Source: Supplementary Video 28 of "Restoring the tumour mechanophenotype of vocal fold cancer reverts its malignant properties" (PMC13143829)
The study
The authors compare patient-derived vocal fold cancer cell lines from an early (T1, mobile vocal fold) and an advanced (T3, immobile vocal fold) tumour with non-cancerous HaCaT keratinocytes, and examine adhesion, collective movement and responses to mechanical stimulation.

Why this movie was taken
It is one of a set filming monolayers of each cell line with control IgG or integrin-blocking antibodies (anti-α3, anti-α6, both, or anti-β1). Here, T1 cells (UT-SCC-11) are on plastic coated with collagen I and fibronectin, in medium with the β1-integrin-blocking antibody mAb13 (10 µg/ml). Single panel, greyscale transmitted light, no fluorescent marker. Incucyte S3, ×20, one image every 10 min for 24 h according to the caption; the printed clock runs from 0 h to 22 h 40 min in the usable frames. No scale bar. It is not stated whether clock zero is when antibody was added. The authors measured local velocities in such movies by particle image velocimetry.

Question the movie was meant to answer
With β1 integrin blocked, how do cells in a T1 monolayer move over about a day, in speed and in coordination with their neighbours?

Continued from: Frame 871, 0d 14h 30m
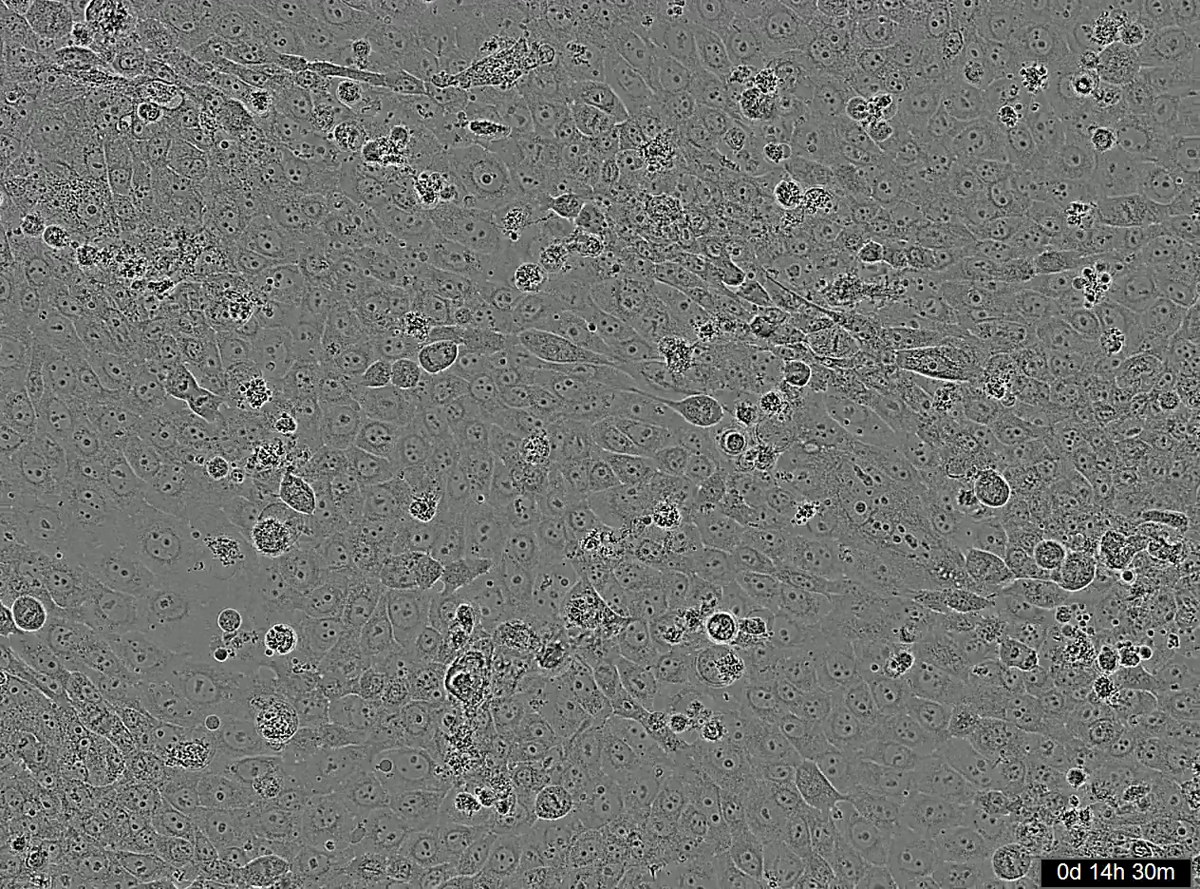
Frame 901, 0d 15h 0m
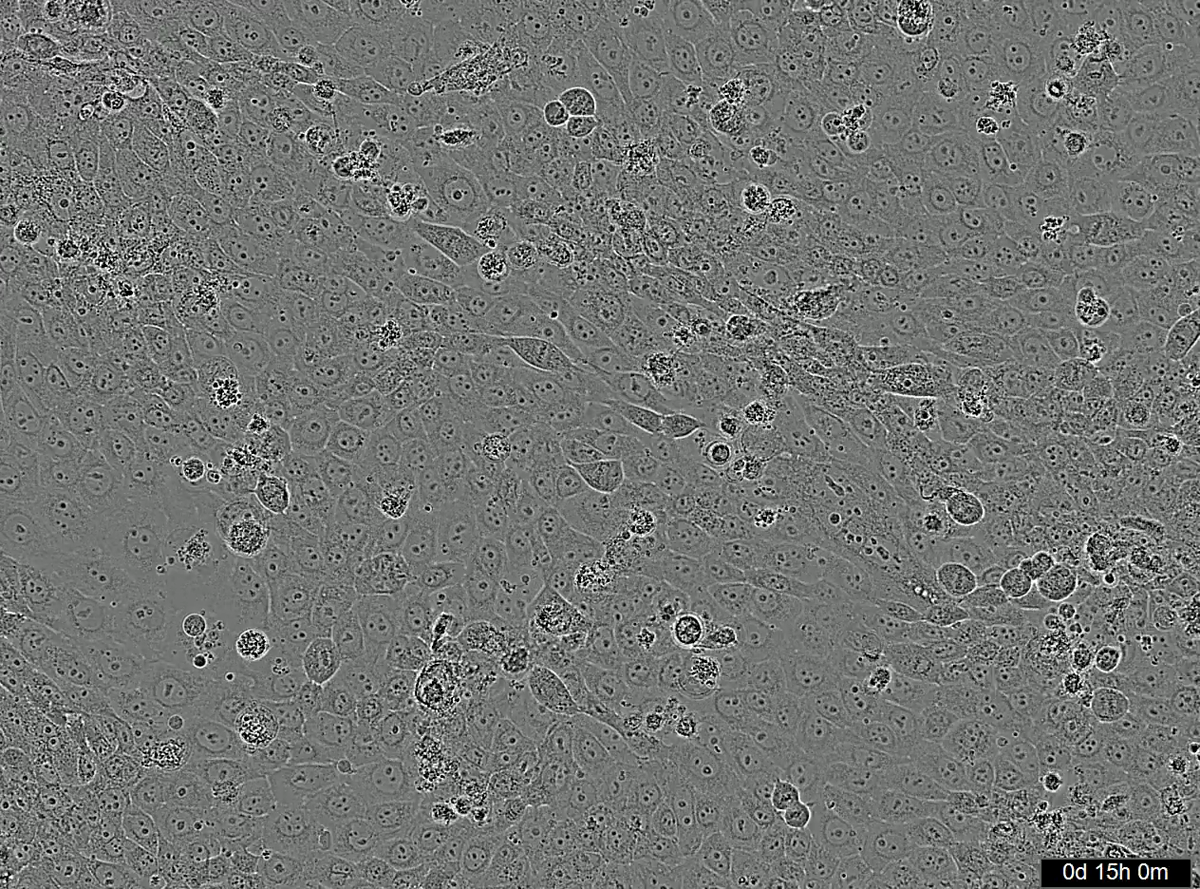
The T1 sheet keeps an even pace: the ring-shaped cell, upper cells and downstream cells each move somewhat over half a cell width. Headings still differ regionally, so coordination has not become sheet-wide.

At mid-sheet, an oval cell held by one long tail stays anchored through mitosis, pinches by 14 h 50 min and leaves two tapered daughters aligned with the tail by 15 h 0 min. This repeats the axis seen below the vesicle and favours retained anchors, or tension along them, guiding division.

Near the upper edge, a large sphere with a distinct internal line gives three compact bodies by 15 h 0 min. This may be a tripolar mitosis, which is common in carcinoma cells with extra centrosomes, although an adjacent round cell could mimic it.

Of the two far-edge spheres, one apparently divides by 14 h 40 min, while the other stays round. Its products remain compact 20 minutes later, so respreading varies; crowding, weaker grip or abnormal division could each delay it.

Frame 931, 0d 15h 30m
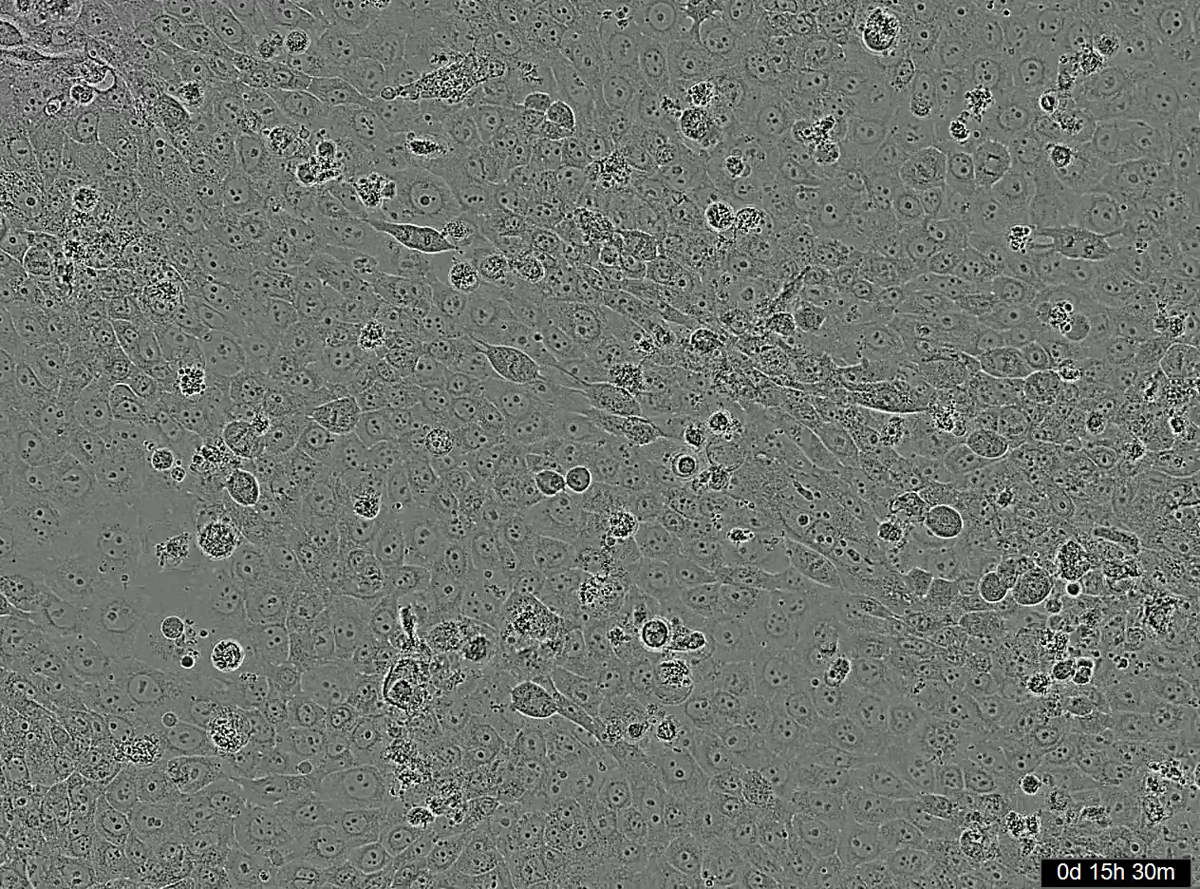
Adhesion recovery in the T1 sheet differs even between touching neighbours, so β1 antibody exposure alone does not set how fast daughters respread. At the far edge, a sphere splits by 15 h 20 min and its daughters are angular and flattening 10 minutes later, while the adjacent compact cluster stays largely rounded. Local crowding or cell health probably contributes. An elongated cell nearer the flank divides by 15 h 10 min and flattens by 15 h 20 min, yet the mid-sheet polygonal cell rounds before forming two spheres at 15 h 30 min.

The suspected tripolar mitosis now shows only two distinct compact bodies. The third may have flattened or rejoined a sibling, so tripolar division remains unproven.

Beyond these cells, a rounded granular cell breaks into blebs beside a pale, smooth vesicle by 15 h 10 min, probably dying as its membrane balloons.

The ring-shaped cell keeps its pace, and the flat sheet now moves at almost the same speed along the flow, so the earlier stretching has nearly stopped. Only the rounded far-edge bodies lag, at about three-quarters of that distance, perhaps because they are poorly attached.

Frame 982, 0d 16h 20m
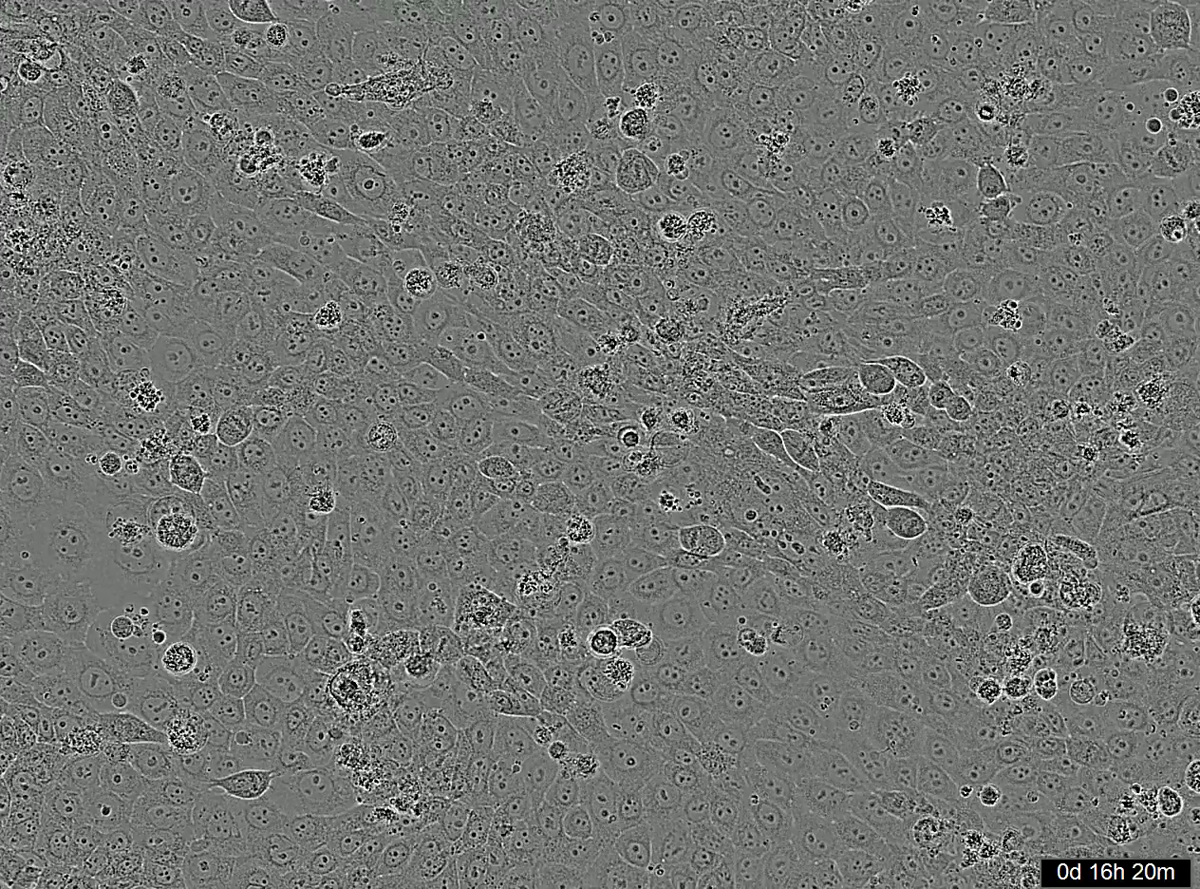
A run of divisions passes through neighbouring cells of the T1 sheet, and most daughters soon respread, so residual grip persists. Several adjoining cells beside the upper flowing streak round up or bulge together by 15 h 50 min, and one splits by 16 h 20 min. Such clustering again suggests shared cell-cycle timing, or perhaps local crowding. Just above them, a flat cell contracts into a spindle by 15 h 40 min, shows a metaphase-like bar, divides along its length by 16 h 10 min, and its daughters are nearly flat 10 minutes later. A rounder cell nearby splits by 15 h 50 min and flattens by 16 h 10 min, so rounding does not prevent quick re-anchoring.

A large far-edge sphere stays round while its smaller neighbour becomes tapered, repeating the uneven adhesion seen there.

The ring-shaped cell travels a little over one cell width. The large sphere covers about three-quarters of that, but the flat cells around it are only slightly slower than the ring-shaped cell, so the lag belongs mainly to the sphere. Some upper-edge cells drift outward as they advance while trailing upper cells still edge toward mid-sheet, so headings differ slightly between regions.

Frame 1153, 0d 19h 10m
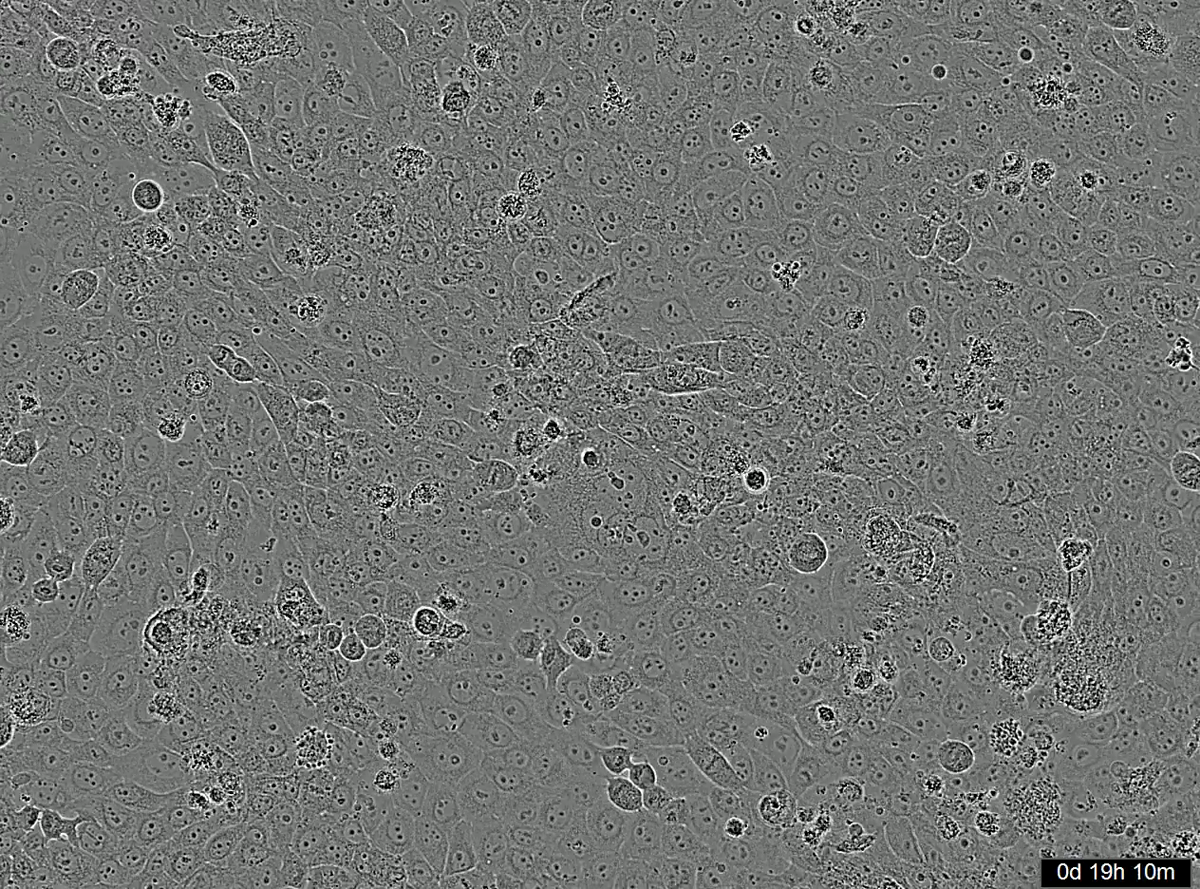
The T1 sheet keeps its pace into the twentieth hour, so prolonged antibody exposure still brings no visible arrest. The ring-shaped cell travels about four cell widths in 170 minutes, and the large far-edge sphere nearly as far, so its lag has eased. The sheet also turns as a whole: upper trailing cells stop descending and drift toward the upper edge by about 16 h 50 min, and cells lower down follow within the next hour or two. The local convergence therefore ends, and headings are now more alike than at any earlier time. The turn probably spreads through coupled neighbours, although shared drift could add to it.

Re-anchoring also continues. The rounded cells of the upper streak flatten into spindles by 17 h 10 min. Nearer the leading side, a sphere splits by 18 h 10 min and its daughters have flattened by 18 h 40 min.

The large sphere, however, stays round throughout, far longer than the mitoses seen here, suggesting mitotic arrest or lost grip. Below the streak, a lemon-shaped cell turns granular by 17 h 40 min, then condenses by 18 h 40 min, probably dying. At the far edge, two refractile bodies share a taut strand for about two hours; it may be a retraction fibre or unresolved division bridge.

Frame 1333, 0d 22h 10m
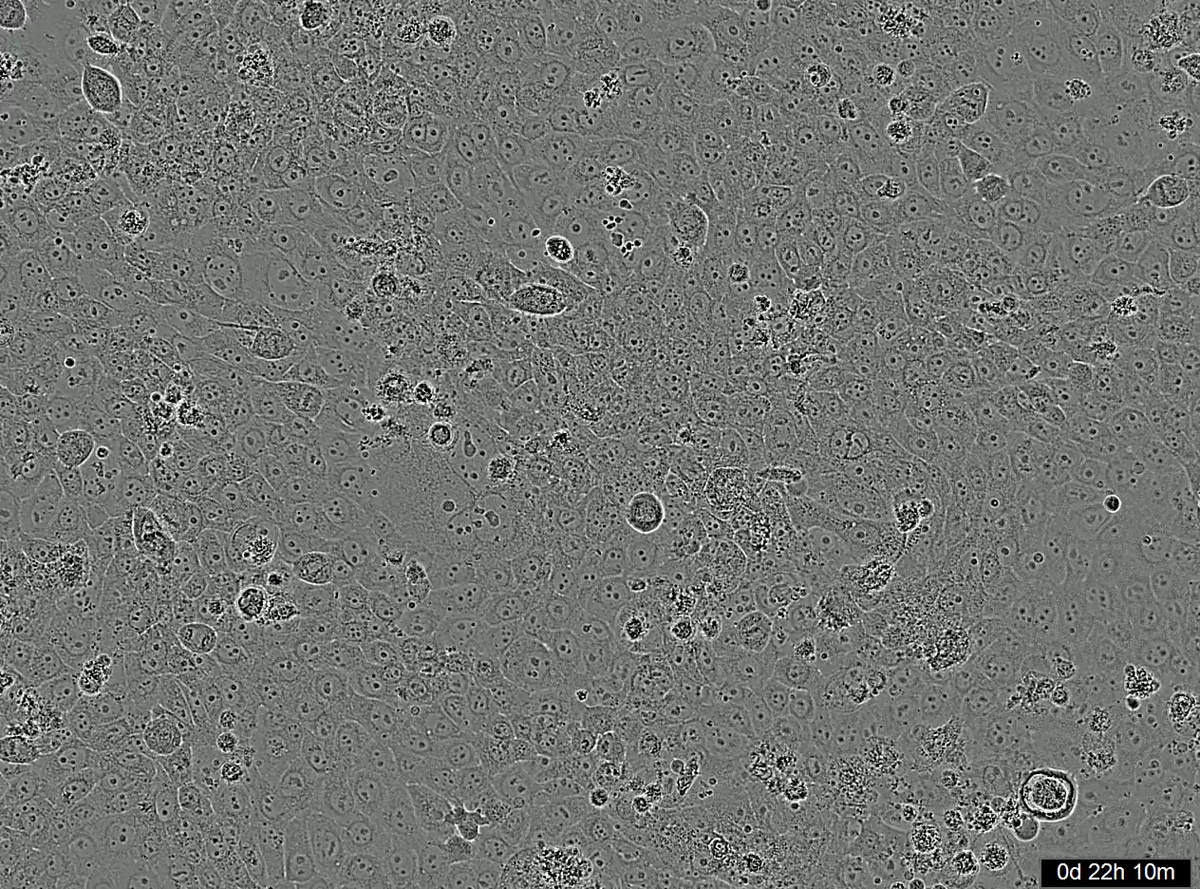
The T1 sheet keeps moving, and its headings stay alike: landmarks from the leading side, mid-sheet, the far edge and the upper region all drift toward the upper side, so the earlier convergence has not returned. Shared drift could contribute. Until it leaves the field, the ring-shaped cell covers about one and a half cell widths per hour, and the large sphere about three-quarters as far. The sphere's lag is thus back, although the flat sheet moves at nearly uniform speed.

Residual grip persists. Behind the ring-shaped cell, a round trio flattens by 20h 10min; nearby, a large cell rounded at 19h 40min is a pair by 20h 10min. The large sphere never respreads. The two far-edge refractile bodies also stay joined by their taut strand, which has now lasted more than four hours; that is long for an ordinary division bridge, so a tether between dying or detached cells is also possible.

Below them, a granular cell blebs at 19h 40min, contracts into a sphere by 20h 40min, then fragments by 21h 40min, probably slow apoptosis in which contraction interrupts blebbing. A thick-walled cell carried in from the trailing side holds a round inner body, perhaps an engulfed neighbour or a large vacuole.

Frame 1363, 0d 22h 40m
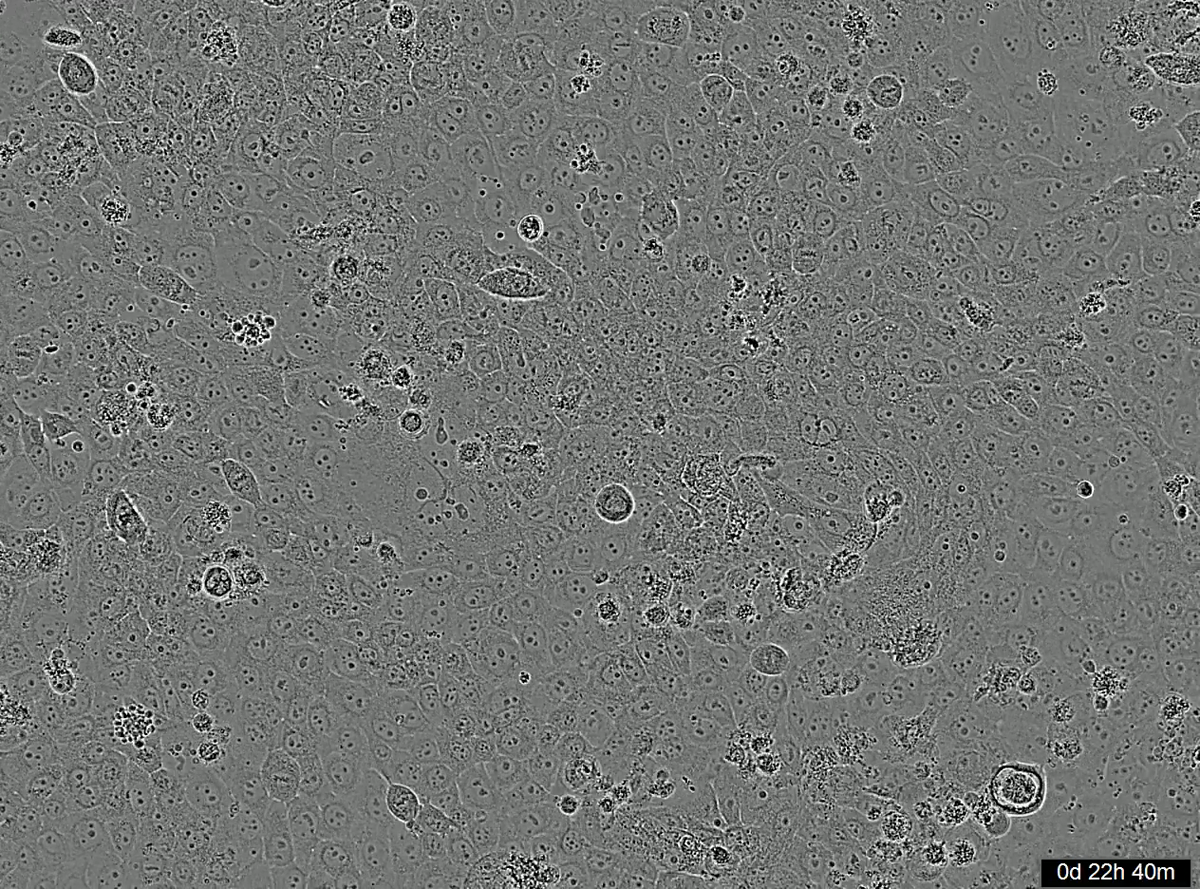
At the end of the usable record, the T1 sheet is still flowing, with no visible arrest after nearly 23 hours. The large sphere, the thick-walled cell and landmarks near the upper edge each travel somewhat over half a cell width in 30 minutes, so the sphere no longer lags. Upper cells turn slightly more steeply than the thick-walled cell, so small regional differences in heading remain.

Adhesion is still adjusted quickly. Beside the granular bodies ahead of the thick-walled cell, a polygonal cell in apparent metaphase seems to divide with little rounding, and its products lie low in the sheet by 22 h 40 min. Its neighbour goes from flat to oval within 10 minutes and shows a metaphase-like bar.

Death continues too: toward the leading side, a long-tailed cell erupts into blebs between 22 h 20 and 22 h 30 min, and a rounded granular cell farther down blebs by 22 h 40 min, both probably apoptotic.

Residual β1 or other integrins probably sustain traction. A T1 sheet given control IgG flows at nearly the same speed at this clock time, so any slowing is slight, and one field of each cannot separate it from ordinary variation.

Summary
In this T1 sheet, cadherin junctions probably share forces between neighbours while integrins grip the coated plastic, and that grip must be released and rebuilt at each division. The nearly confluent sheet flowed from 0 h to 22 h 40 min without arrest, typically at about 1.2 to 1.4 cell widths per hour. The ring-shaped cell moved obliquely until about 9 h, slowed to roughly half its earlier speed between 9 h 10 min and 12 h 10 min, then recovered as its course straightened. The sheet fanned out most at 4 to 7 h, and its trailing half converged across the flow from about 9 to 16 h, most strongly near 12 to 13 h. From about 16 h the whole sheet turned slightly toward the upper edge and its headings became more alike.

Throughout, cells divided and most daughters flattened within tens of minutes, so residual β1 activity or other integrins probably still supported adhesion. Some cells blebbed and fragmented, probably by apoptosis. A vacuole-like space collapsed abruptly after 12 h 10 min.

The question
Under mAb13, T1 cells keep moving collectively for almost a day, with only local and temporary slowing. Neighbours share headings over regions many cells wide, while different regions shear, fan out or converge, mainly before 16 h. The intermediate frames show the regional headings, and those after 16 h show their alignment.

The T1 movie with control IgG gives a first comparison. Local velocities average nearly the same over 23 h (IgG about 8% faster) and the IgG sheet is also strongly aligned. The IgG sheet speeds up in its last third, to about 15% faster than this one, and aligns earlier; the mAb13 sheet does not speed up. The IgG sheet flows in a different direction, and this sheet deforms as it moves, so a common stage drift is unlikely to explain most of the motion. β1 blockade at this dose therefore does not stop or scatter the sheet, and any effect on speed or coordination is modest. One field of each cannot show whether the differences exceed ordinary variation; replicate velocity maps, a scale bar and the time of antibody addition are needed.

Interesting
Adjacent cells differ in mitotic rounding. Some become spheres, while others keep tapered ends through metaphase and divide along them (14 h to 15 h). Retained anchors or tissue tension may orient division; in other cells, retraction fibres guide spindle position and daughter respreading (PMC7614879). I am confident of the shapes, less of the cause. Label active β1, αv and DNA, cut the tails by laser, and compare with IgG.

Neighbours sometimes round and divide nearly together, as above the granular patch from 13 h 40 min to 14 h 20 min. They may be sisters with matched cell cycles, or share a mechanical cue. Confidence is moderate for the timing and low for the cause. Trace lineages with a FUCCI reporter and test whether non-sister neighbours synchronise beyond chance.

One large far-edge sphere stays round for over six hours, to 22 h 40 min, yet travels with the sheet. It could be mitotically arrested, or detached but held by neighbours. I am confident that it stays round, but not why. Image DNA, cyclin B1 and E-cadherin, and compare the frequency of such cells with IgG.

Granular, refractile material covers about two to three times more of this field than of the IgG field, so β1 blockade may cost some cells their survival. The difference is already present at clock zero, so seeding or earlier antibody exposure could also explain it, and my confidence in the cause is low. Add a caspase reporter and count deaths per cell in replicate fields.

